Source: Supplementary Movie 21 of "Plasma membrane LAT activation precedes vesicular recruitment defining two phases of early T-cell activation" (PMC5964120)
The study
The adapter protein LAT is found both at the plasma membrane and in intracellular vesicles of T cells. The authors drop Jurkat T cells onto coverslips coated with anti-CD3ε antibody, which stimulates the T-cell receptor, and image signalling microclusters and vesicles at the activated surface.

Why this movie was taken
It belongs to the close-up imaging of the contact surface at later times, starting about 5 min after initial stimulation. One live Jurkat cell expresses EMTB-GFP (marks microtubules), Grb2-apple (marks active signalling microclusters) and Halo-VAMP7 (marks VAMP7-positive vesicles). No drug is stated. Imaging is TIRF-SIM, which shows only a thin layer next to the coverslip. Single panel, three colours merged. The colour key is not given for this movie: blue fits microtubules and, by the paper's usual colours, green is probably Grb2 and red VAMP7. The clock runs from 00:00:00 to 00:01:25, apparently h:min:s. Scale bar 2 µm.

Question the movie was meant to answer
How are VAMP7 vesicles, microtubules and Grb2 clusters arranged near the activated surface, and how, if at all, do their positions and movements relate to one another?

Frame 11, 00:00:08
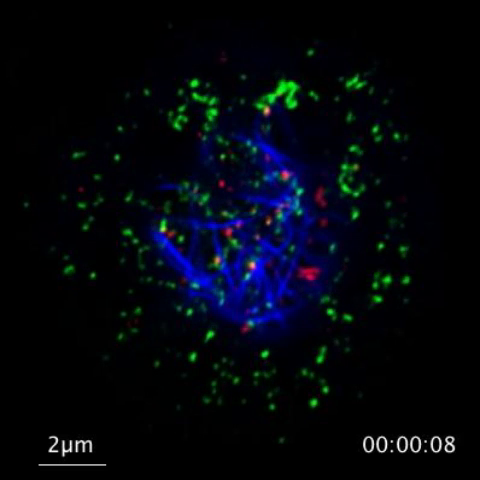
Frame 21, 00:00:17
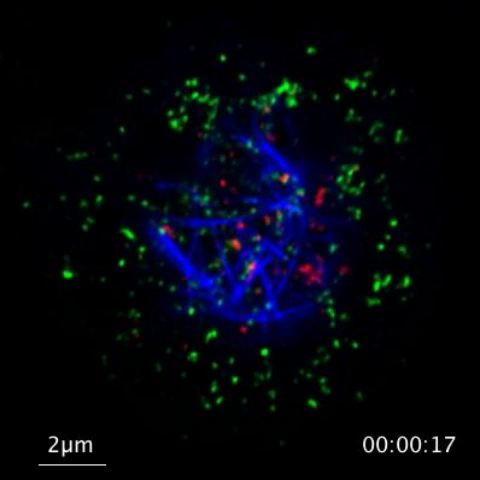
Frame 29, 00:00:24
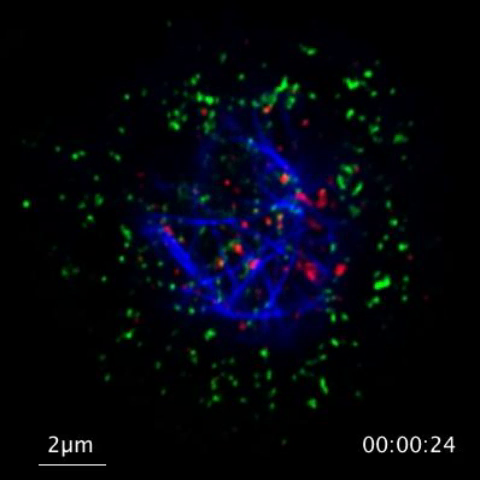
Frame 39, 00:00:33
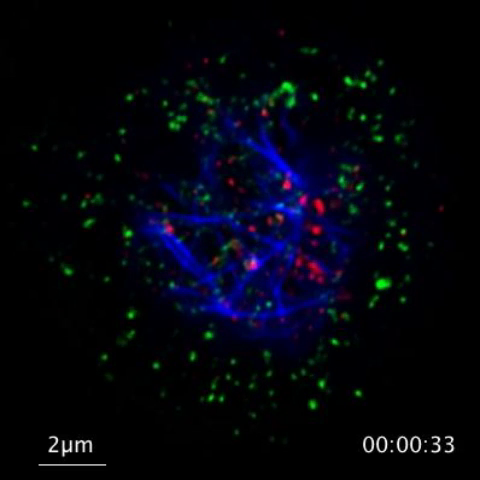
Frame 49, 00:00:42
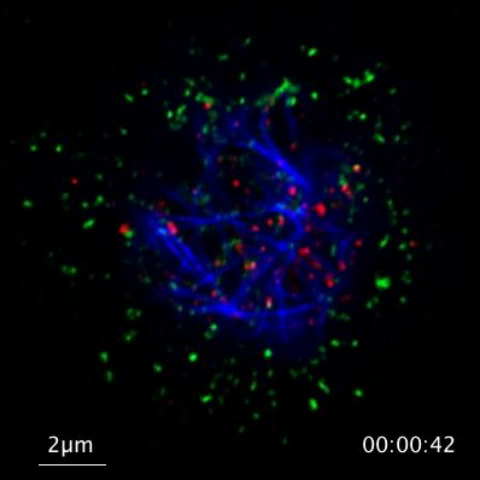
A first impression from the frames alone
One VAMP7-Grb2 double-positive body stays at one site while surrounding central Grb2 disappears. Seen: a body carrying both markers occupies almost the same position from frame 3-6 to frame 98. It overlaps a filament around frames 25-42, then remains after that filament fades, and still shows paired spots at 84-98, although central Grb2 has dropped to about an eighth. Inference: it could be a docked compartment carrying signalling complexes, or a plasma-membrane cluster protected by an adjacent vesicle. Its persistence is an exception to the central loss and shows that a VAMP7 contact need not be followed by Grb2 loss.

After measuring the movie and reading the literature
One vesicle–signal pair stays put as neighbours fade
In one activated T cell, one VAMP7-marked body stays on one Grb2 signalling spot for the whole 85-second movie while most other central Grb2 spots nearly vanish, but spots without VAMP7 lasted as well, so there is no sign that the vesicle protects the spot, and the source paper already describes vesicles dwelling at signalling clusters.

Two things this movie cannot settle come first: whether the Grb2 sits on the membrane or the vesicle, and how much of its dimming is bleaching. The test of whether VAMP7 protects Grb2 could be run, and came out against it.

Several minutes after a Jurkat cell lands on activating antibody, Grb2 clusters in the middle of its contact fade while VAMP7 vesicles gather. One body keeps both markers. It is real: near x 251, y 265, VAMP7 stays within about 80 nm of its mean position, and Grb2 within about 110 nm, for 85 s without a break. A filament crosses it until about frame 42 and then shifts sideways; the body stays. It is the only one of 55 central Grb2 spots to remain double-positive throughout.

Late green is not spill-over: at frames 90-98 the body has the highest green-to-red ratio of 24 comparably bright or brighter VAMP7 spots, 0.33 against a median of 0.08. Random overlap is also unlikely: two of three persistent VAMP7 sites have persistent Grb2, against 0.04 for shifted images.

'Exception' needs care. Grb2 at the body still falls about five-fold, to 0.19-0.22. Other central spots fall to 0.08-0.13 and peripheral ones to 0.20-0.27, with a wide spread. Three other central spots keep Grb2 with little or no VAMP7. VAMP7-overlapped spots keep as much Grb2 as the body in 1 of 12 cases, poorly overlapped ones in 3 of 25 (p 0.59). Contact need not be followed by complete Grb2 loss in this one body; protection is unsupported.

My reading is a vesicle held at one long-lived microcluster. The two centres are not resolved apart, so one compartment carrying both remains a serious rival.

In other movies, 3 of 23 red sites in a nocodazole-treated cell stay double-positive, though vesicles are arrested there; in the ZAP-70 movie 2 of 461 do. In conventional TIRF, the brightest stationary VAMP7 body has no Grb2 enrichment, so immobility does not imply Grb2.

The source paper is the nearest known work. It already reports vesicles dwelling at clusters (Fig. 5), slowing at LAT flares (Fig. 6) and Grb2 staying or rising after VAMP7 arrives (Fig. 7). Here no Grb2 rise accompanies VAMP7 brightening, though bleaching could hide one. What is left as new is one long-lived example in one cell: a modest addition.

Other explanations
1. One compartment carrying both VAMP7 and Grb2 (~27%). For: centres not resolved apart; ring or two-lobe look at frames 32-98. Against: Grb2 bright before VAMP7 is, though red is low over the whole field in the first frames.
2. Chance superposition of a stationary vesicle on an ordinary long-lived cluster (~13%). For: a VAMP7-free spot at x 207, y 337 survives as well (ratio 0.22, VAMP7 in 2% of time points); movie 2 has a stationary VAMP7 body without Grb2. Against: the shift null, 0.04 expected against 2 seen, which excludes random placement but not a shared confinement zone.
3. VAMP7 contact protects Grb2 (<5%). Against: central spots overlapped by VAMP7 in over 30% of frames reach the body's ratio in 1 of 12, those under 10% in 3 of 25; median difference -0.016, permutation p 0.59; rho 0.05, p 0.73. For: tracked survival 47% against 19%, but tracking can hop to neighbours, including this body.
4. Late green is crosstalk or colour leakage (<3%). Against: at frames 90-98 the body has green/red 0.33, highest of 24 VAMP7 spots at or above 60% of its brightness, median 0.08. In the four earlier epochs it ranks at 0.83-1.0, not always first.
5. Serial unrelated spots (<3%). Against: continuous kymograph; maximum red step 1.8 px.

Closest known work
PMC5964120 (source, opened): nearest. Same: VAMP7 vesicles dwell at clusters, and Grb2 stays in clusters after vesicle recruitment. Left as new: one 85 s Grb2/VAMP7 pair at fixed position in TIRF-SIM, followed against fading neighbours.
PMC6336795 (opened at passages): Grb2/LAT complexes sit beside ZAP-70 in TIRF-SIM; the passages returned do not concern VAMP7.
PMC7916135 (opened at passages): live TIRF of LAT with VAMP7 at activation sites; the passages do not follow Grb2.
PMC7034843 and PMC7265453 (abstracts only): LAT recycling and endosomal TCR signalling, leads for rival 1.

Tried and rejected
Tested and rejected as explanations: crosstalk, serial spots, drift, random overlap. Tested and not found: a protective effect of VAMP7. Withdrawn: my own reading that vesicle and cluster lie side by side; a simulation of colour compression shows that offsets of 2-6 px would be measurable, but the body's offset is within the scatter of other spots. Not settled: the bleaching share. Whole-field green falls to 0.34, which includes new clusters and edge signal. Whether VAMP7 arrives after frame 2 is uncertain. The first movie-2 measurement failed on an indexing error and was redone.

